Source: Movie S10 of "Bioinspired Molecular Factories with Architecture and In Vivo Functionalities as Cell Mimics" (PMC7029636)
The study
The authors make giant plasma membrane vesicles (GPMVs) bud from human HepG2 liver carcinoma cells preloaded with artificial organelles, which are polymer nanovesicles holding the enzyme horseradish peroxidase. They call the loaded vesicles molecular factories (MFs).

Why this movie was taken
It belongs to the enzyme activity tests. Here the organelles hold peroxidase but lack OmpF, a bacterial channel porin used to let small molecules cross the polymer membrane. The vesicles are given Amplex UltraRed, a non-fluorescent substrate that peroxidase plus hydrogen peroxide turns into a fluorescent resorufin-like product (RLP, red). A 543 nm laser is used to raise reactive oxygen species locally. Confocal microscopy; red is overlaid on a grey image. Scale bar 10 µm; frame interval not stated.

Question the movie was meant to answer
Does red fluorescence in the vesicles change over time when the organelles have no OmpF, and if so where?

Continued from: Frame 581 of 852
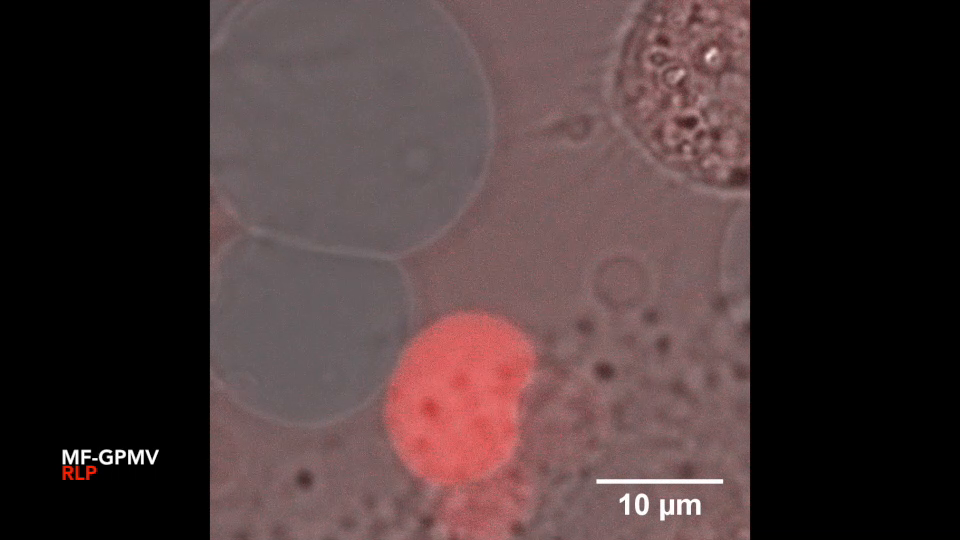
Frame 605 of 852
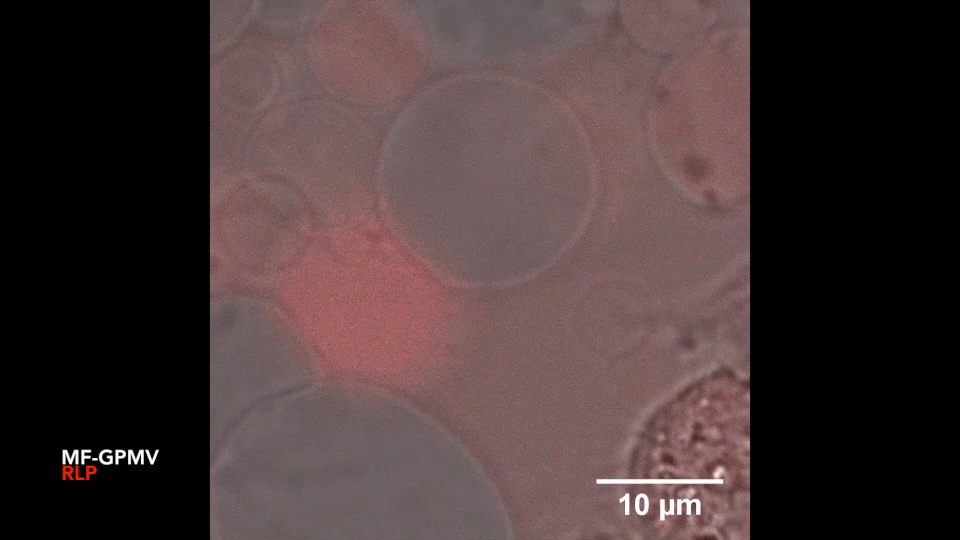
RLP begins accumulating in a newly reached group of vesicles soon after the field settles there, which strengthens the case that laser scanning drives conversion. The notched compartment leaves the field still bright. Here, a region about 12 µm wide among several dark GPMVs starts barely above the medium, then brightens progressively while the surrounding outlines hold nearly still. A vesicle beyond it also gains RLP, and one at the side with dark spots gains more weakly, so onset is local but not unique.

The brightest region has no clear membrane of its own: its signal stops fairly sharply against the dark vesicles but fades gradually on the open side. Free product there should diffuse into the medium within seconds or less, so a compartment mostly above or below the focal plane is likelier than a leak, although its outline is unproven and slight focus drift could add brightness. The largest dark vesicles gain little or nothing under the same light, so light alone is insufficient. The enzyme responsible and the role of OmpF remain unresolved.

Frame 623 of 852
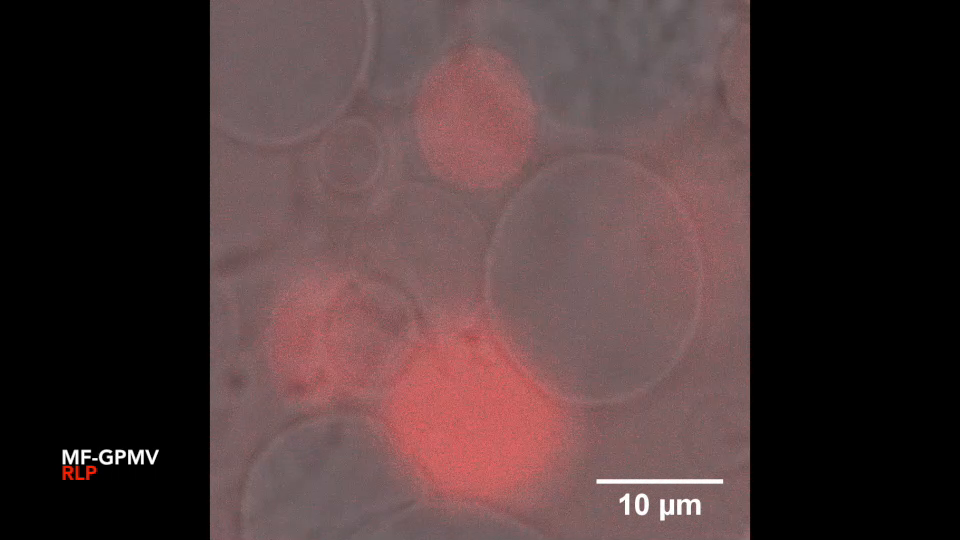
Several compartments in this cluster keep accumulating RLP, with the brightest rising furthest. It climbs at a nearly even pace from scan to scan. Part of that rise coincides with field movement, but it continues while neighbouring outlines hold nearly still, so conversion outpacing loss is likelier than position alone. The vesicle beyond it also brightens and fills fairly evenly, while a patch beside the main source goes from faint to clear as it enters the field.

The brightest region stays compact as it intensifies, with soft open edges and no broad halo in the medium. This strengthens the case for a sealed compartment partly out of focus, since leaked product would disperse. The signal beside it crosses a vesicle rim without a step, and haze covers only one side of the large dark vesicle; both fit overlap in depth rather than dye entry. Other dark lumens stay dark under the same scanning. Late elongation is probably scanning distortion. The enzyme source and OmpF's role remain unresolved.

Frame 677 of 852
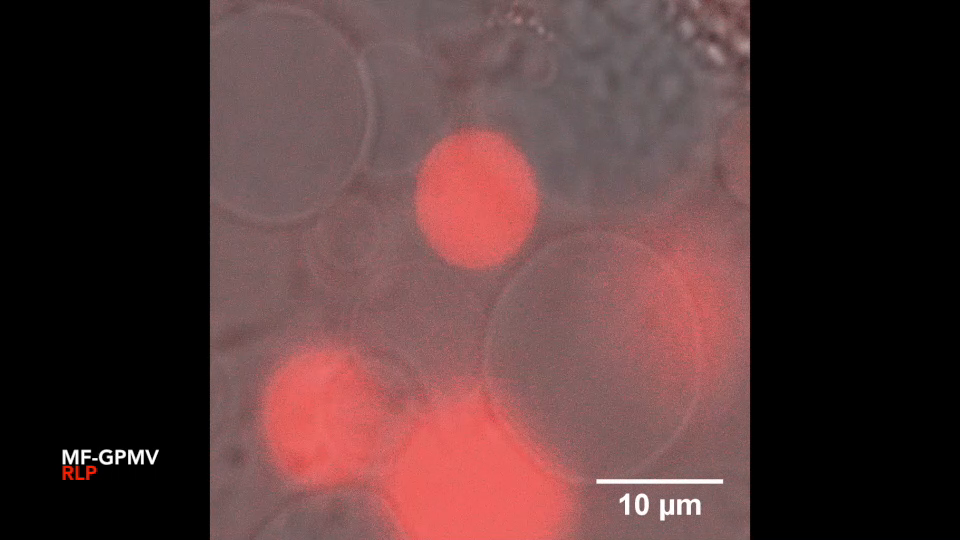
The loaded compartments keep converting substrate under repeated scanning, now as a group. Between field movements, while outlines hold nearly still, RLP rises progressively in the brightest region, the well-defined vesicle beyond it (about 10 µm across) and the spotted vesicle at the side. The brightest nears display saturation first and the other two approach it, so part of the earlier ranking probably reflected delay or rate rather than a fixed capacity. The medium between them rises far less, and a dark lumen nearby hardly changes, which argues against a general gain increase.

The spotted vesicle's RLP resolves into a compact body beside a weakly labelled, overlapping outline, so two compartments probably lie there. The patch beside the large dark vesicle also intensifies, yet still fades across its rim without a step, supporting an out-of-focus source.

The mottled region nearby stays far below the medium under the same light. It is therefore probably a dye-excluding bleb, vacuole or GPMV overlapping cell material, and its darkness says little about conversion by the cells. Retained HepG2 enzymes, leaky organelles and free peroxidase remain possible; OmpF's role is still untested.

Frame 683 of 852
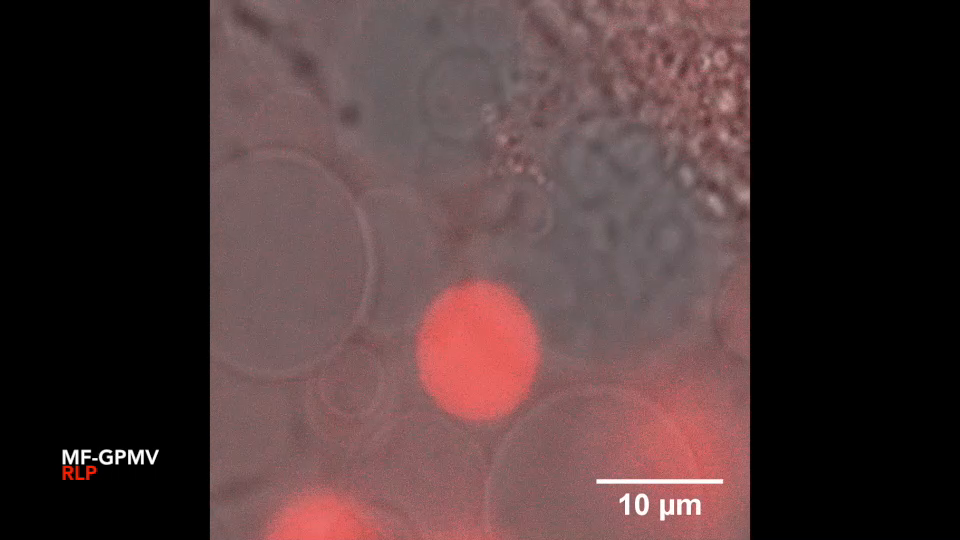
The well-defined GPMV keeps its RLP as the field moves toward the granular cell. It stays evenly filled and sharply bounded, but near display saturation further production could go unseen. The patch across the large dark vesicle's rim softens slightly while other outlines sharpen, so a small focus change is likelier than product loss.

The cell now in view carries weak RLP signal among its granules, whereas the mottled region beside it stays below the medium, which again fits a dye-excluding compartment overlapping cell material. The granular signal could be cellular conversion, trapped dye or autofluorescence.

Two nested outlines, the inner about 5 µm across, become clearer beside a dark GPMV. Neither holds RLP clearly above the medium, so proximity to loaded vesicles does not fill them. They may be one vesicle inside another or overlapping in depth. This brief interval gives no reaction rate and no OmpF test.

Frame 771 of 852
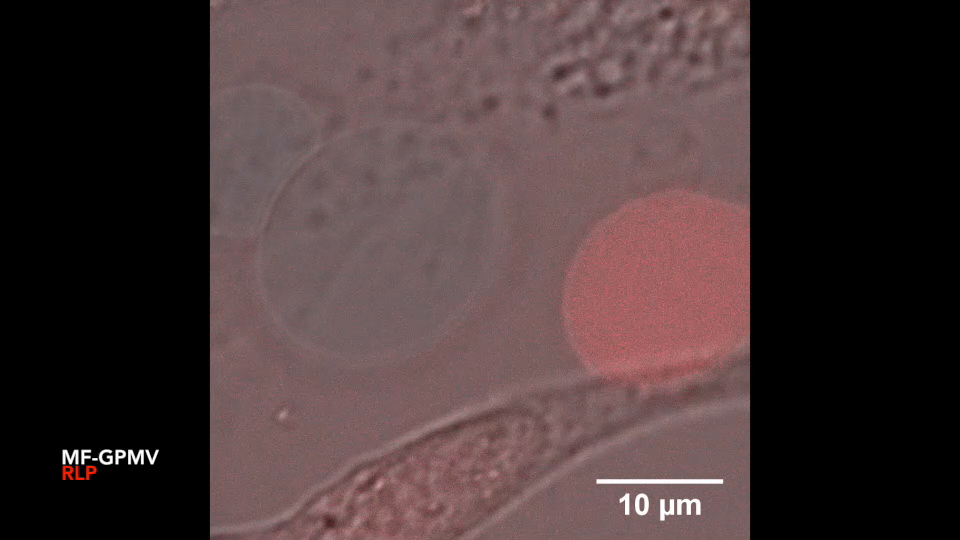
Substrate conversion starts again in fresh compartments as scanning reaches them. A small GPMV beyond the granular cell is weak when first seen and gains RLP with the soft patch beside it. A vesicle roughly 16 µm tall, abutting a spindle-shaped cell, then goes from barely above the medium to clearly filled. Its rim is already sharp while it is weak, so focus alone is a poor explanation, although its move in from the field edge makes the rate uncertain. This repeated weak arrival and later rise supports light-driven oxidation, probably through local peroxide.

The neighbouring GPMV, about 19 µm across, stays below the medium throughout, so light is insufficient without substrate entry, a catalyst or both. Its dark spots may be enclosed or overlapping cell material; they are too large to be single polymer organelles.

The bright vesicle overlaps the cell's edge without visibly filling it, and the cell's weak granular signal does not clearly rise. Peroxidase leakage and OmpF dependence remain unresolved.

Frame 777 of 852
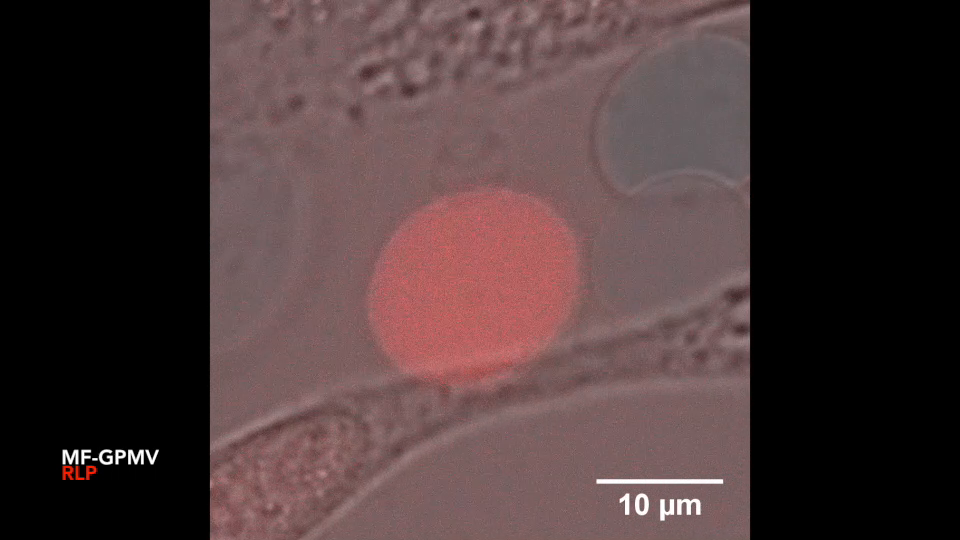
The loaded GPMV keeps its RLP as it comes fully into view, about 16-17 µm across, evenly filled and sharply bounded. It looks brighter, and each gain arrives with a new scan that is also a step of the field, so this interval alone cannot separate conversion from position. Its earlier rise continued while the field was nearly still, so continued conversion is the likelier reading.

Two newly seen GPMVs beyond it differ under the same scanning. The upper holds clearly less signal than the medium, while the lower, only about a micrometre from the loaded vesicle, is intermediate. The lower vesicle may be more permeable to dye. It bulges into the upper one, as expected if it has higher internal pressure and the two really touch.

RLP shows no visible spread from the loaded vesicle into the underlying cell and does not fill this close neighbour, which again points to slow escape. OmpF remains untested.

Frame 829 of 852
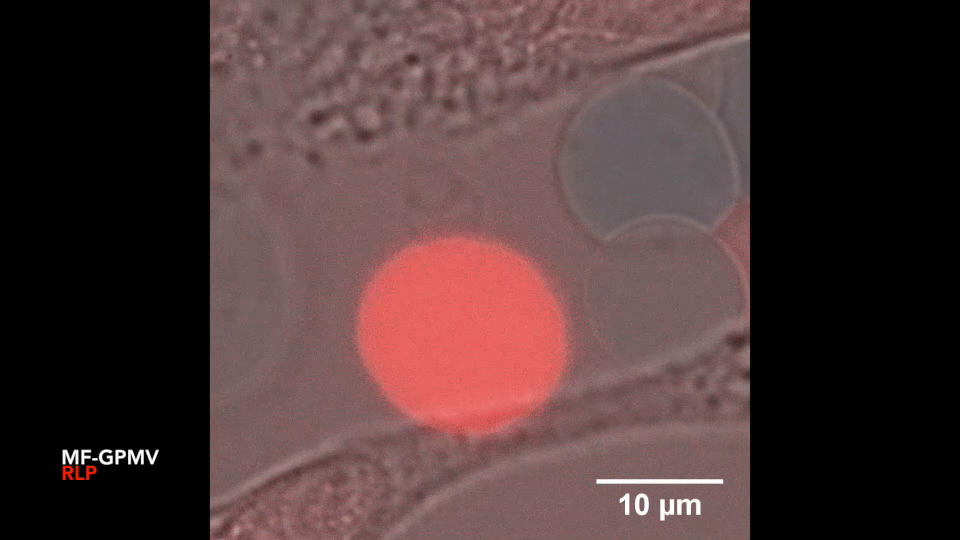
The loaded GPMV is accumulating RLP faster than it loses it. It brightens progressively while its rim, the neighbouring vesicles and the cell edge hold nearly still, then approaches display saturation, so its changing position is not needed to explain the rise. The oval outline seen as it arrived was scanning distortion; the vesicle is round, about 16-17 µm across.

Product fills the lumen evenly throughout, with no brighter patch marking its source, as expected if a small dye mixes faster than it forms. The slight haze outside the rim is probably out-of-focus glow, because the medium shows no general rise.

Another RLP-bearing compartment is now exposed beyond the two vesicle neighbours and also seems to brighten. The lower neighbour, between both sources, creeps up toward the medium without passing it, as a slightly permeable vesicle would, although glow from both sides could add. The upper stays far below the medium without change. Light-driven peroxide could feed peroxidase in the bright compartments, but the unlabelled enzyme source and uncertain OmpF condition leave that unproven.

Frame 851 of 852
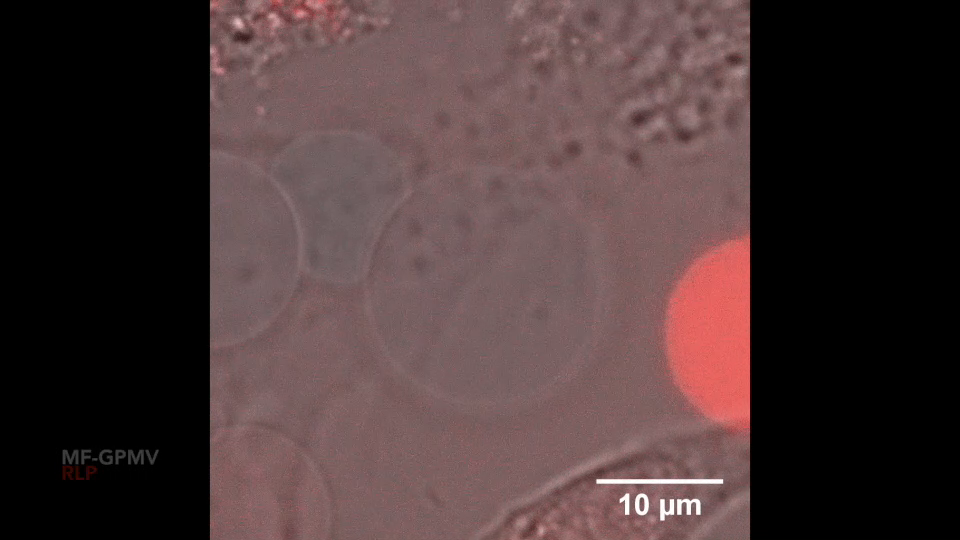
The loaded GPMV keeps its RLP as it leaves the field, still evenly filled but too near display saturation to show further production. The roughly 19 µm GPMV, only about 5 µm away, returns to view still slightly below the medium, so repeated scanning and a strong RLP source nearby have not filled it. Its dark spots hold their arrangement, and similar spots lie outside its rim toward the granular cell, so overlapping cell material is now likelier than enclosed cargo.

Beyond it, a smaller dark GPMV is squeezed between two larger ones that both bulge into it, as expected if its internal pressure is lower. Another vesicle nearby holds RLP slightly above the medium without a clear rise, while granules in a distant cell are strongly bright.

Across the movie, RLP builds up selectively in individual compartments. The study's companion clip, captioned as having OmpF, shows much weaker RLP in few vesicles, the reverse of what a pore requirement predicts. In earlier work, peroxidase polymersomes without OmpF stayed inactive in cells (PMC5859287). The two clips may therefore have been exchanged, and strong conversion here cannot safely be read as happening without OmpF.

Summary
GPMVs shed from HepG2 cells are cytosol-filled compartments without a working cortex. In the intended design, Amplex UltraRed and peroxide cross the vesicle membrane and then the polymer wall to reach peroxidase, which makes RLP. The moving field can be followed as one continuous clip; the frame interval is unknown, so times are frame numbers.

No RLP-filled vesicle is evident at frame 1, but a focus change reveals one that then brightens steadily by frame 53. At each new site the pattern repeats: vesicles arrive at or little above the medium, then fill while outlines hold still. Examples are the first large vesicle by 137, a small and an indented vesicle over 265-351, a notched compartment by 581, a cluster through 605-677 and a large GPMV by 829. Several approach display saturation.

Product fills the clearly focused lumens evenly and stops at the membrane, so it mixes quickly inside but escapes slowly. Many neighbours stay dark under the same scanning. Starting weak and rising during scanning fits laser-generated peroxide feeding peroxidase, but cellular enzymes (PMC4708625) or autocatalytic photo-oxidation (PMC7954804) could contribute.

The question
RLP fluorescence clearly changes over time: it rises many-fold above the medium inside selected vesicles or vesicle-like compartments, while the medium rises only slightly and many adjoining GPMVs change little. Frames 265-351, 555-581, 605-677 and 777-829 show this best. Frames 447 and 851 show dark GPMVs near bright ones.

Whether this happens without OmpF is doubtful. The file order and caption say OmpF is missing, but the companion Movie 9, captioned as having OmpF and carrying the same label, shows far weaker RLP: its brightest vesicles rise above the medium by roughly a quarter as much, though display settings are not known to match. That is the reverse of the design. In earlier work, peroxide and Amplex UltraRed crossed cell membranes but not polymersome walls, and peroxidase polymersomes without OmpF stayed inactive (PMC5859287). The simplest reading is that the two files were exchanged, so that this movie shows OmpF-equipped organelles; I think this likely but cannot prove it. If the caption is right, conversion does not require OmpF, and leaky polymer walls, free peroxidase, HepG2 enzymes or photo-oxidation must explain it. Acquisition records and a repeat with matched settings would settle it.

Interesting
Many GPMVs hold less signal than the medium (frames 277, 447, 851), probably because their membranes admit product slowly and they make little of their own. I am fairly sure of the lower signal, because it holds for the red excess over grey. Two such vesicles drift upward: the one below the indented vesicle matches the medium by frame 433, and one beside the last loaded GPMV nearly does by 829, while others stay flat. Slow entry is likely, out-of-focus glow possible. Adding resorufin outside and labelling the organelles would separate permeability from enzyme load.

Neighbours can follow different time courses: from frame 387 to 441 the ringed vesicle gains RLP while the small one beside it fades slightly. The small one may be short of substrate, leaking, bleaching or over-oxidising its product. The divergence is clear, its cause uncertain. Fresh substrate, peroxide titration and photobleaching recovery could distinguish these.

Some vesicles bulge into neighbours, and at frame 851 a small dark GPMV is squeezed between two larger ones. Different internal pressures, perhaps from osmotic content, could produce this. I am moderately sure of the contacts but less sure of the pressures. Membrane-labelled z-stacks, osmotic shifts and micropipette aspiration would test it.

